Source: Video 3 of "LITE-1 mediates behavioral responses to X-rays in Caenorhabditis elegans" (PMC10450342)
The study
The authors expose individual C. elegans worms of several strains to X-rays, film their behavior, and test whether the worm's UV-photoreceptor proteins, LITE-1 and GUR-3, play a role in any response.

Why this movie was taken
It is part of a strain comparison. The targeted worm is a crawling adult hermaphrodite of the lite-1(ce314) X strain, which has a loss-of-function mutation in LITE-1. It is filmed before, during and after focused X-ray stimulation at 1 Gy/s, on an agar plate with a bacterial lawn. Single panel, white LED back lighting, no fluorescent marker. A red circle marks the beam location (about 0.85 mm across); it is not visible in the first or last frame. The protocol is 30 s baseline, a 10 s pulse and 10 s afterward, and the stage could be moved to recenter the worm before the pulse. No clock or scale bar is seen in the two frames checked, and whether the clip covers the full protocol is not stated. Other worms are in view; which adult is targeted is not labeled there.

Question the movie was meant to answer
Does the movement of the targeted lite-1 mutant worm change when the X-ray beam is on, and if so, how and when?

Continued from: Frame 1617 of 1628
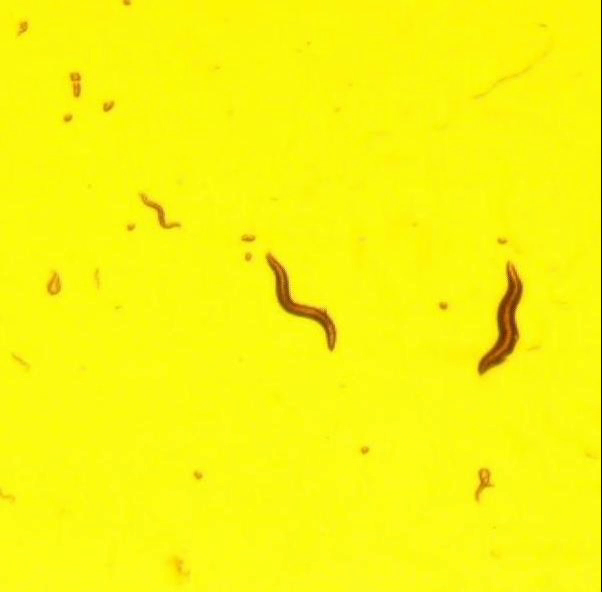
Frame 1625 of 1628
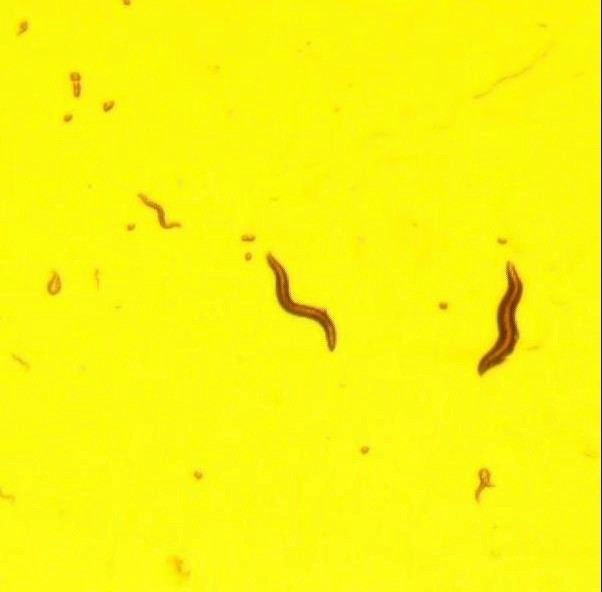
The targeted worm nearly holds its place after the short reversal: its S bends hardly move along the body and the egg stays against its flank, while the probable head tip straightens slightly. Any advance is about 1% of body length, too little to call a run. The interval is probably only about a quarter of a second, a fraction of a crawling cycle. It fits the brief hesitation worms often show between backing and forward crawling, when neither command circuit is producing much thrust, while the head motor neurons already keep the tip moving. The held bends suggest that muscle tone persists, with no sign of paralysis.

The unexposed adult and the larvae are still, so nothing sets the irradiated worm apart. If the pulse lasted 10 s, about 10 s have passed since it ended and the recording is ending. No delayed escape through GUR-3 or peroxide has become clear, though a response beginning later would be missed.

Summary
Crawling worms generate head bends and pass them tailward; in other work, AVB and B-type motor neurons drive forward movement, and AVA and A-type neurons drive backing. Times take the pulse as 10 s, about 31 frames per second. The targeted lite-1 adult reversed briefly and made an omega-like turn within the first 3 s (frame 93), then crawled forward in uneven bouts, steering with its head. It reversed again at about 21–23 s (by frame 721), resumed on a new heading by about 26 s (801), and stalled from about 28 s as its head reached a small larva (841–989). It began to edge forward again about half a second before the beam came on, at about 32 s (993). Under the beam it crawled forward slowly, stalled for about 2 s, backed once about 7 s after onset, and resumed. The beam went off at about 42 s (1305). Afterward it crept forward, then made a short reversal about 8 s after offset (by 1617). The second adult dwelled throughout, shifting only slightly, while several larvae crawled or coiled.

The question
No clear, time-locked change in the mutant's movement accompanied the X-ray beam, and it stayed inside the marker for the whole pulse. Its forward creep restarted before onset (989, 993) and continued without fleeing (1093). Mean speed along the body was about 0.06 body lengths per second in the beam, the same as over the preceding 14 s, though below the first part of baseline. Its single reversal (1093–1297) was shorter than the last baseline one (517–721). Beam offset brought no immediate change (1301–1305), and slow crawling continued (1413). In companion films the wild-type worm left the marker about 9 s after onset and the gur-3 worm after about 7 s, while the gur-3 lite-1 double mutant stayed. So rapid escape is absent in this worm, and the comparison fits a need for LITE-1 rather than GUR-3. A weak or delayed effect on pace or reversals cannot be excluded, especially as a larva touched it; sham pulses and repeats are needed.

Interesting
1. The two adults differ on the same lawn: one travels repeatedly, the other stays put. They may be in roaming and dwelling states, which other work links to PDF and serotonin signalling. The contrast is clear, the cause a guess: age, egg laying or local food could explain it. Longer tracking with calcium imaging or serotonin mutants would test this.

2. A small larva may shape the adult's behaviour more than the beam does. It barely leaves its place from frame 1 to 841; the adult stalls and slips back slightly when its head first reaches it (841–989), and reverses in the beam just as the larva disappears against or beneath it (1093–1297). Touch may explain both; I am unsure, since the adult also pushed past the larva in the beam without backing. Clearing larvae and eggs, or testing touch-defective lite-1 double mutants, would separate touch from X-rays.

3. Some larvae outside the beam hold tight loops (1301, 1625). These could be omega turns or, less likely, a strain-linked coordination defect. Confidence is low; comparing coiling frequency in stage-matched wild-type and lite-1 larvae would distinguish them.

